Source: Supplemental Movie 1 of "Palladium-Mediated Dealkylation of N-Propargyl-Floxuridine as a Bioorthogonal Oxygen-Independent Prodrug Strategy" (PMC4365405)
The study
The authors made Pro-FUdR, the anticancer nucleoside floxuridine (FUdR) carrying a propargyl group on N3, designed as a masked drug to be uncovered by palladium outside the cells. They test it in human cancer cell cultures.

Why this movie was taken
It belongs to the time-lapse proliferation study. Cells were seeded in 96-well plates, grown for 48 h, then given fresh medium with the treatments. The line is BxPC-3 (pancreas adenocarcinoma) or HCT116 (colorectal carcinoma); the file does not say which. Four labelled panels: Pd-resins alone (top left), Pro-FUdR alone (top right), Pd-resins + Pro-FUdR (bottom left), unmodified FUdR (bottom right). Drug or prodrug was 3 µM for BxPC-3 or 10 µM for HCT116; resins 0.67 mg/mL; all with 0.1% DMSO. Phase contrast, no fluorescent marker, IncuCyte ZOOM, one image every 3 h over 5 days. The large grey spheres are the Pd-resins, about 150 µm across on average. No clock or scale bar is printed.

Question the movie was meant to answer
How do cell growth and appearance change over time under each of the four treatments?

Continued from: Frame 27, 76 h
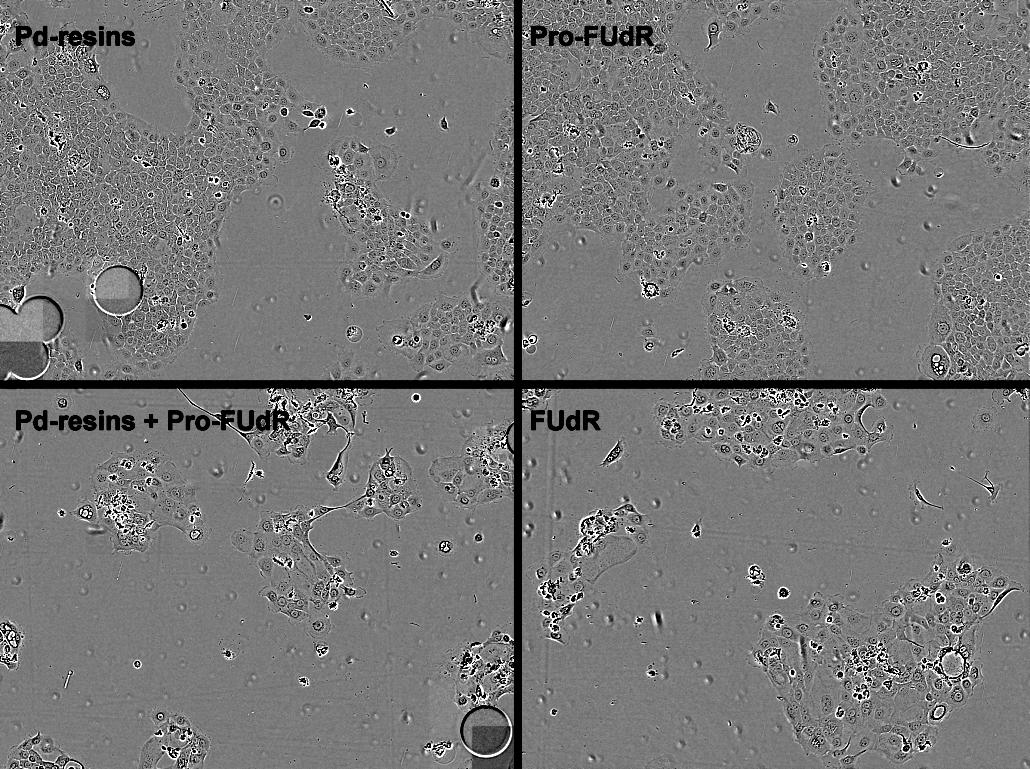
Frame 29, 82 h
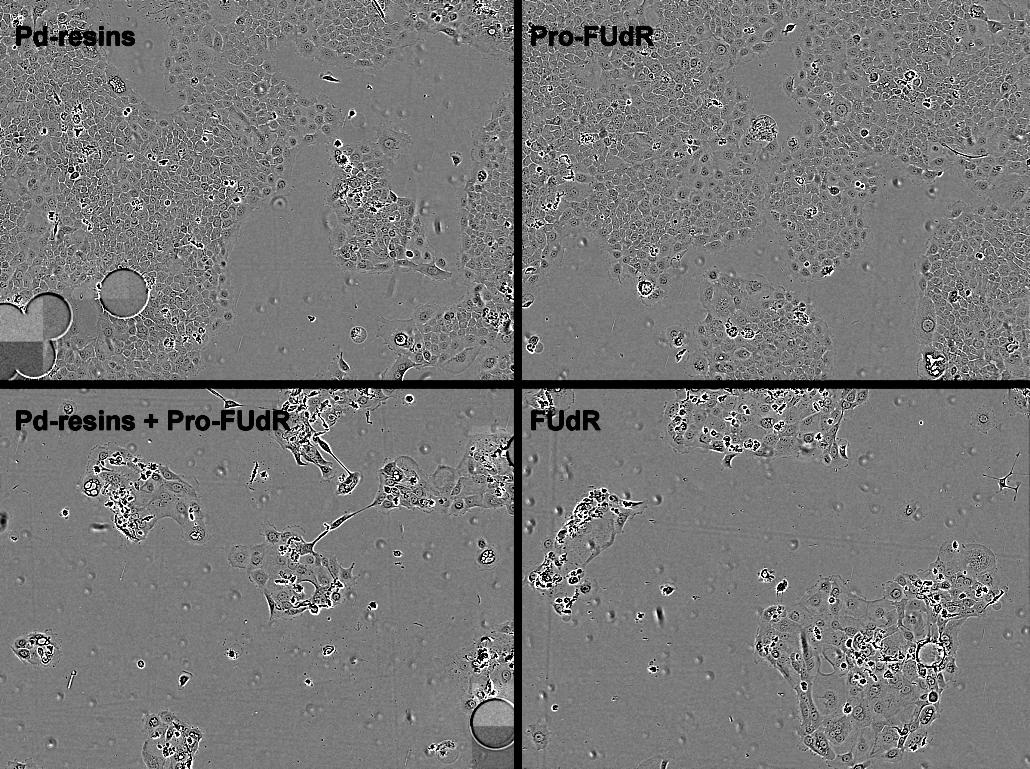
The drug-exposed islands are now mostly contracting, while the control sheets keep advancing into each other. In the combination culture, the central island draws in its lower part by 82 h, and its link to the right-hand lobe stretches into a single thin cellular strand. That lobe meets the group beyond it, so enlarged cells can still migrate and make contacts without visibly replenishing the sheet. The fan I described on the left island at 76 h was transient: its edge has pulled back into an arch. The lower-left island has left view by 79 h, by retraction or detachment.

FUdR cells behave alike: the upper sheet loses its right-hand projection and the left island narrows around its granular clusters. Arrested replication, continued contractility and some death would explain this.

With Pro-FUdR alone, the oval island joins the upper-right sheet and nearly closes its gap with the left one. With resins alone, cells spread into the space between the beads, again showing tolerance of the palladium carrier.

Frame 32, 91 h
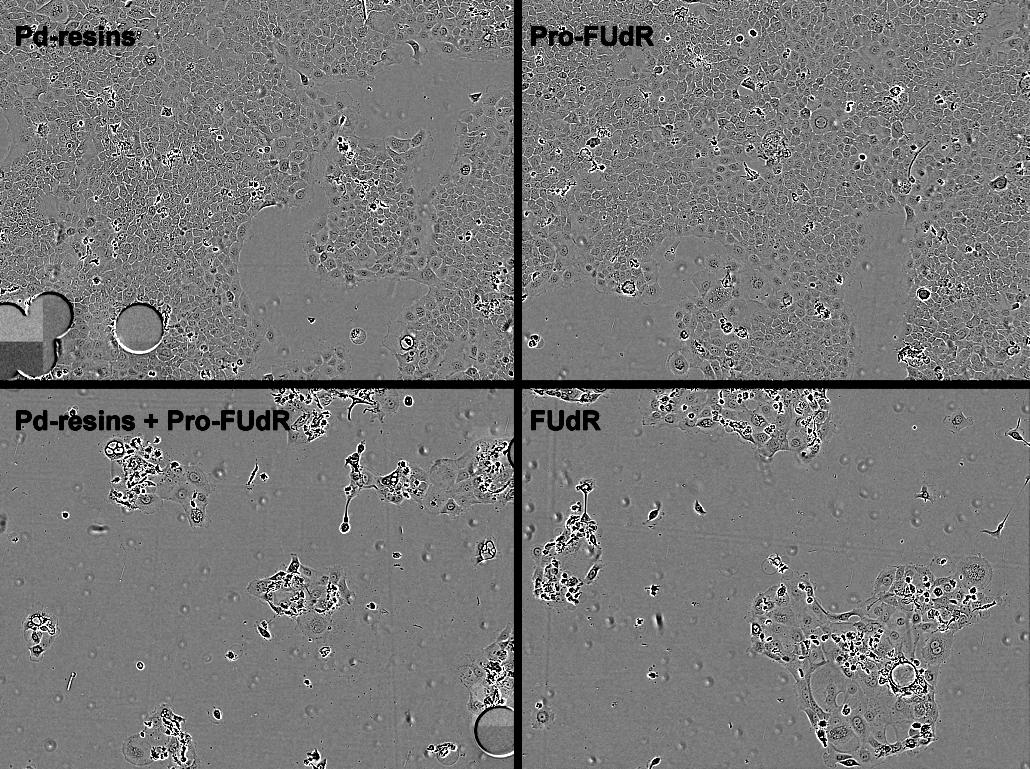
The drug-exposed cells are losing their last connections while both control cultures approach confluence. In the combination culture, cells from the upper fragment reach the thin bridge by 85 h, briefly linking three groups. By 88 h both links have stretched into fine cords, and by 91 h both have failed, leaving a beaded process that ends in a rounded tip. Migration and adhesion thus persist but are probably too weak for the pull; death of the bridging cells would look much the same. The central and left islands condense around phase-bright, granular cells, consistent with dying cells or retraction, with few flat cells left.

FUdR cells follow the same course: the left island collapses into a cluster with a stalk, and solitary cells appear beyond the main sheet, which survives with enlarged cells and a taut, notched upper edge.

With Pro-FUdR alone, the left and oval sheets fuse by 85 h and take in the bottom island by 88 h. With resins alone, the central sheet joins its right-hand neighbours. Cells stay small and crowded as both areas expand, so division must be contributing, not just spreading.

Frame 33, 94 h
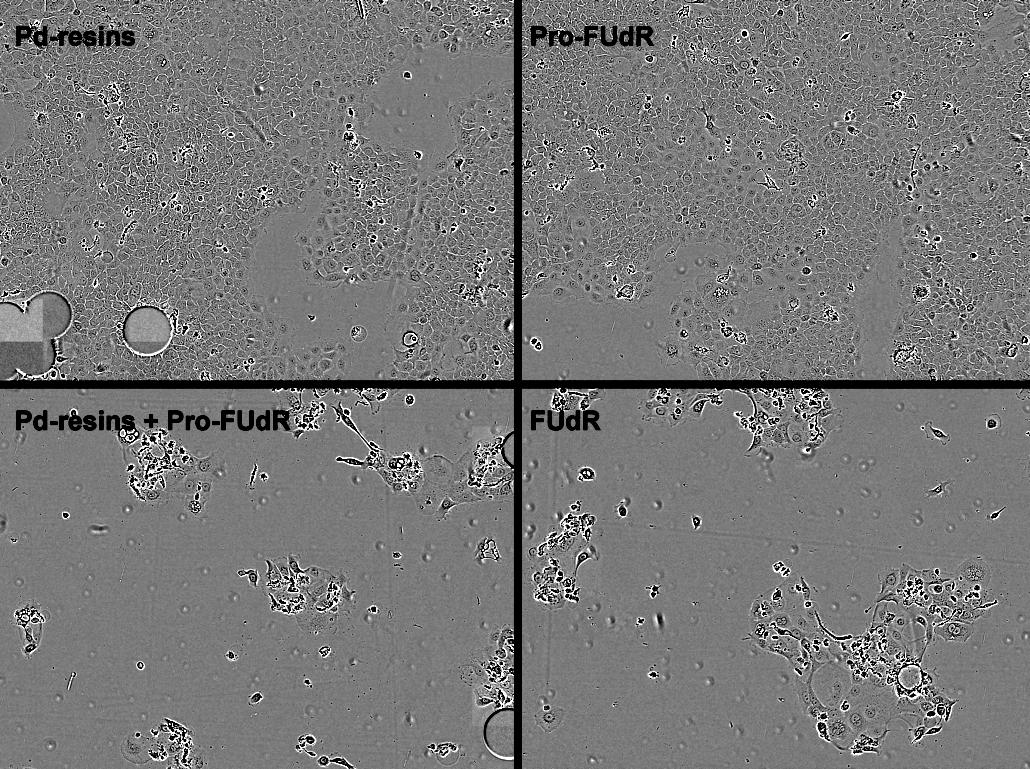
The two control cultures are closing their last gaps while the drug-exposed islands keep splitting. With resins alone, the large left sheet meets the island to its right, and that island also reaches the right-hand sheet, so the channels between them close at their narrow ends. Its cells remain small and crowded right up to the beads. With Pro-FUdR alone, the remaining channel narrows. Advance without obvious thinning again fits continuing division behind migrating margins.

Under FUdR, the upper sheet separates into two clusters, and the left island's stalk breaks, leaving its tip as an isolated rounded cell. The main sheet's upper edge recedes beneath a curved cellular cord. Contractility on sparse contacts, or death of bridging cells, could cause each break.

In the combination culture, the beaded hanging process is gone, and a spindle-shaped cell now extends from that group toward the upper fragment. Some survivors therefore still remodel their cytoskeleton and protrude, so replication arrest has not killed every cell or stopped its movement.

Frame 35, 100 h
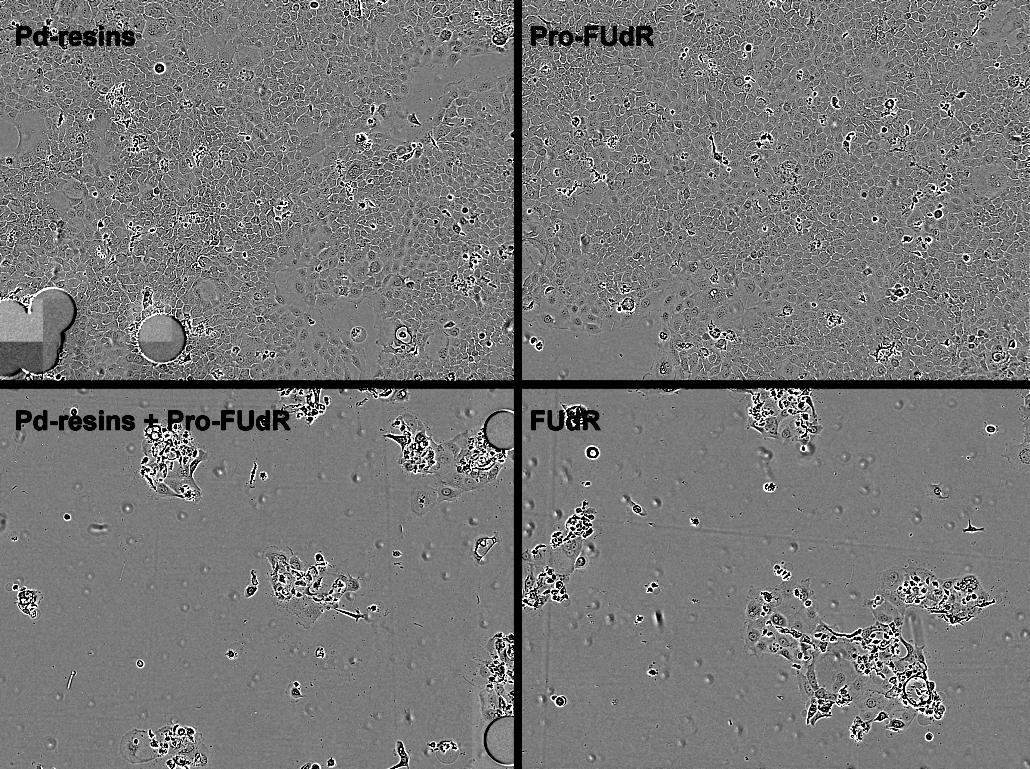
The control sheets are now sealing into near-continuous epithelia while the FUdR sheet breaks into pieces. With resins alone, cells cross a channel about one bead wide (roughly 150 µm) within 6 h, about 12 µm/h per margin if both advance equally. That pace points to migration and flattening of front cells, which look broader than the crowded cells behind; division probably supplies the reserve. Pro-FUdR cells close their channel too, leaving bare plastic mainly at the lower left.

Under FUdR, the right lobe loses its broad right-hand connection by 97 h, leaving a taut concave edge on the main sheet; only a neck of a few flat cells still joins them at 100 h. The hole among the very flat lower cells is open at 97 h, and by 100 h its rim has broken into separate clusters. Contraction across too few cells, or death of the bridging cells, could cause both breaks.

In the combination culture, the spindle-shaped cell's reach was transient: it loses the upper fragment by 97 h and the group rounds up. The central island then shows an elongated process on its lower right side, so some survivors apparently remain motile.

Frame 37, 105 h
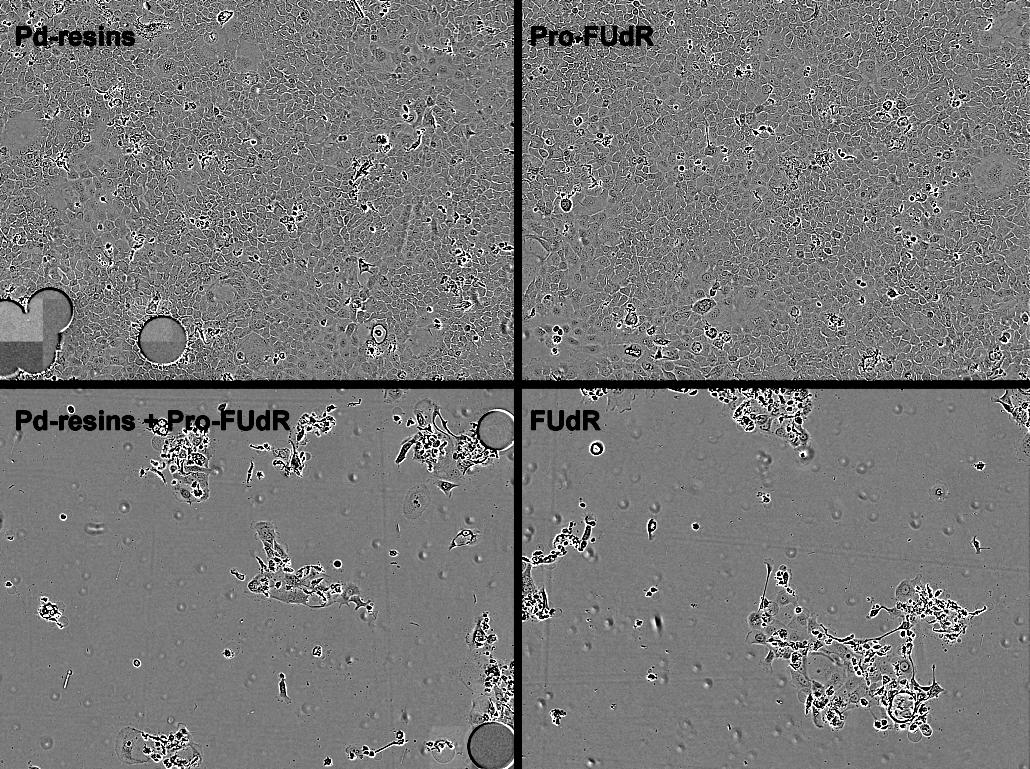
The two control epithelia reach confluence over this interval, while drug-exposed survivors keep rearranging without rebuilding a sheet. With resins alone, cells fill the last clearings at the upper and lower right. With Pro-FUdR alone, they cover most of the lower-left plastic by 102 h and the rest by 105 h. The broader cells at these former fronts probably closed the gaps by migrating and flattening, with earlier division supplying the numbers. Crowding will now limit further area growth, so coverage becomes a poor measure of proliferation.

In the combination culture, the central island's elongated process lengthens to a fine tether by 102 h and gives way by 105 h to a broader, ragged extension, while the island sends an arm of flat cells upward. Survivors here are still spreading. The upper-right group loses flat cells between its clusters, leaving taut strands and one isolated, very broad cell, consistent with growth continuing without division.

Under FUdR, the neck between the right lobe and the main sheet narrows from flat cells to a few thin processes, as cells in it retract or round up. Some contacts evidently outlast proliferation, although several cells in the neck may be dying.

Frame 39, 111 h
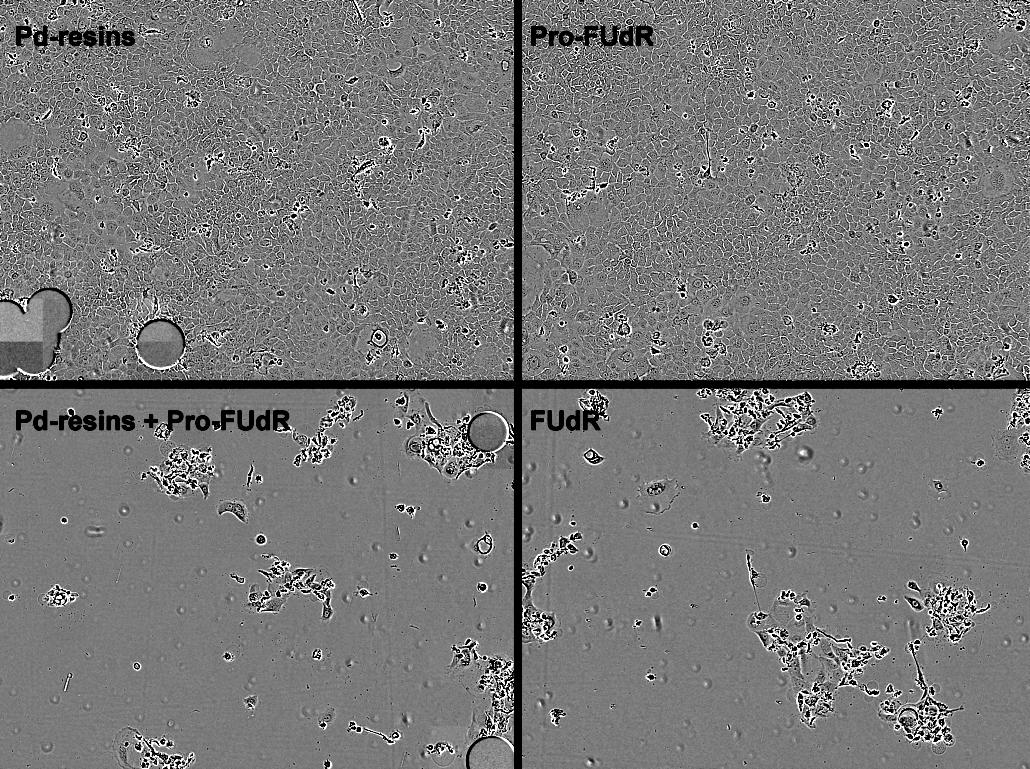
The drug-exposed islands are shrinking into separate clusters, though some survivors still move. In the combination culture, the central island's upward arm thins to a strand behind a flat cell by 108 h. By 111 h that cell is free and crescent-shaped, about 100 µm away and probably crawling, while the island condenses behind it. The isolated broad cell I noted at 105 h rounds up by 108 h, and small phase-bright pieces lie in its place at 111 h. This suggests apoptotic fragmentation, although a failed division is possible. The two upper-right clusters rejoin around the resin, so adhesion persists locally.

Under FUdR, the right lobe's last links fail by 111 h, leaving a compact cluster, and the lower cluster also separates, trailing a long tapered process. Contractility or death of bridging cells fits. A very broad cell beside the upper-left cluster at 108 h lies about 200 µm farther into the open at 111 h, probably the same cell crawling.

Both control epithelia stay confluent and small-celled, including beside the resins. With no bare plastic left, further proliferation there can no longer be judged from coverage.

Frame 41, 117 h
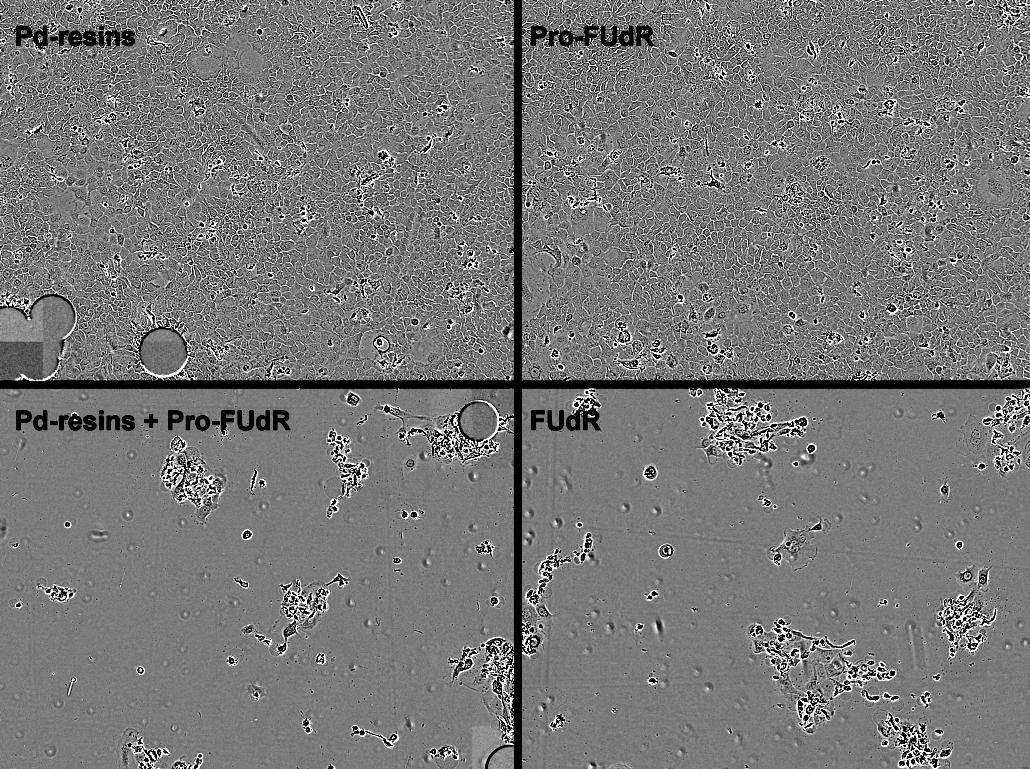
The surviving drug-exposed cells still crawl and stick to one another, but they add no visible sheet as the clusters around them condense. In the combination culture, the crescent-shaped cell that broke free by 111 h appears to reach the upper-left island at 114 h and merge with its edge by 117 h, supporting crawling over passive drift. The central island contracts into a granular cluster, while a group beside the resin extends a long, flat process. Near the right edge, a solitary rounded cell becomes small phase-bright pieces, probably apoptotic.

Under FUdR, the very broad cell keeps roughly the same heading and reaches a spindle-shaped one by 114 h, at roughly 60 to 100 µm/h if it is one cell throughout; 3 h sampling leaves that likely but unproven. The thread tying the spindle cell to the main sheet is gone by 117 h. The lower cluster's tapered process appears to touch the right lobe's cluster at 114 h, but that link too is lost by 117 h as the lower cluster compacts.

Both control epithelia remain confluent. With resins alone, elongated cells radiate around the single bead, probably adhering to it, another sign that palladium's carrier is tolerated.

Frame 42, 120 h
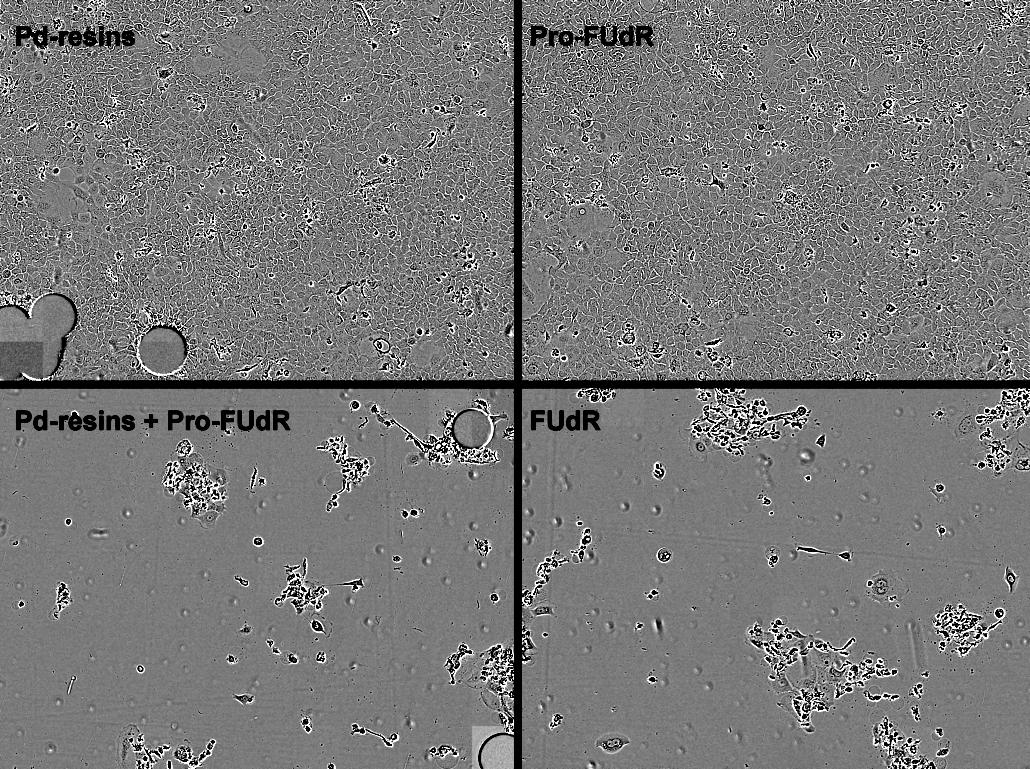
The drug-exposed survivors keep moving while their clusters lose the last flat cells, so 5 days of treatment has ended expansion without killing every cell. In the combination culture, the central island loses its thin skirt and condenses. One small, spiky cell pulls away, still tied by a fine retraction fibre, and another lies free below. The long, flat process beside the resin narrows to a taut cord, probably as actomyosin tension outlasts spreading. The small left cluster pivots as a unit, suggesting weak attachment and perhaps death.

Under FUdR, the broad cell leaves the spindle cell, which is now drawn out; a broad cell farther along the same heading is probably the same one, still crawling. Other solitary spread cells have origins that 3 h sampling cannot show.

Both control epithelia remain confluent and small-celled. Resin plus prodrug thus resembles FUdR, while either alone permits growth, fitting palladium-dependent unmasking; the movie does not measure released FUdR or dTTP.

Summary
These carcinoma cells grow as cohesive epithelial islands that enlarge by division, spreading and fusion. Division needs dTTP, whose synthesis FUdR is known to block. For about 41 h all four cultures respread, migrate and merge, and cells in the combination still divide during the first day, so a replication block could be developing unseen. By 59 h they diverge. With resins alone or Pro-FUdR alone, cells stay small and packed as islands advance and fuse, reaching confluence by about 105 h. With FUdR or the combination, cells become broad and flat, as expected if growth continues without division. Holes open in the combination sheet from 53 h, and it fragments from 64 h. FUdR sheets weaken by 76 h and split from 94 h, the main sheet's last link to its right lobe failing by 111 h. Contractile tension on sparse contacts, together with cell death, probably drives this breakup. By 120 h mainly granular clusters and scattered cells remain, some still crawling.

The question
The movie answers this clearly for growth and appearance, and partly for mechanism. Resins alone and Pro-FUdR alone permit growth from sparse islands (0 h) to small-celled confluent sheets (100 and 120 h). FUdR and the combination allow early island expansion (35 h), then produce enlarged cells and thinning sheets (59 to 76 h), fragmentation (100 h) and condensed clusters (120 h). Covered area in both drug-exposed fields peaks between about 44 and 56 h and later falls, while both controls fill theirs. The combination's match to FUdR fits palladium-dependent unmasking. The movie does not measure released FUdR, dTTP or death, and each condition is one field with unequal starting islands. After confluence, coverage cannot reveal slower division in the controls.

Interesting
Damage in the combination is not confined to cells beside resins: distant islands also enlarge and fragment by 76 to 100 h. Released FUdR probably diffuses through the medium. I am moderately sure, since beads roll and others lie out of view. Immobilised resins, with drug and cell response measured against distance, would test it.

Visible failure lags treatment by about two days in both drug-exposed cultures. In other vertebrate cells FUdR shifts the cell cycle within 3 to 9 h (PMC11249241), yet an isolated combination island gained nuclei from about 35 to nearly 50 between 6 and 23 h. Cells already past S phase, dTTP reserves or gradual FUdR release could explain that gain, and failure of an arrested sheet may itself be slow. The lag is clear, its cause uncertain. EdU labelling, a cell-cycle reporter and timed FUdR measurements would help.

Some drug-exposed cells still crawl and adhere at 111 to 120 h, and several are very broad; one under FUdR apparently travels at 60 to 100 µm/h. They could be senescent-like, arrested or slowly dying. Motility is fairly sure, fate unknown. Frequent single-cell tracking, caspase and senescence markers, and drug washout would show whether any resume division.

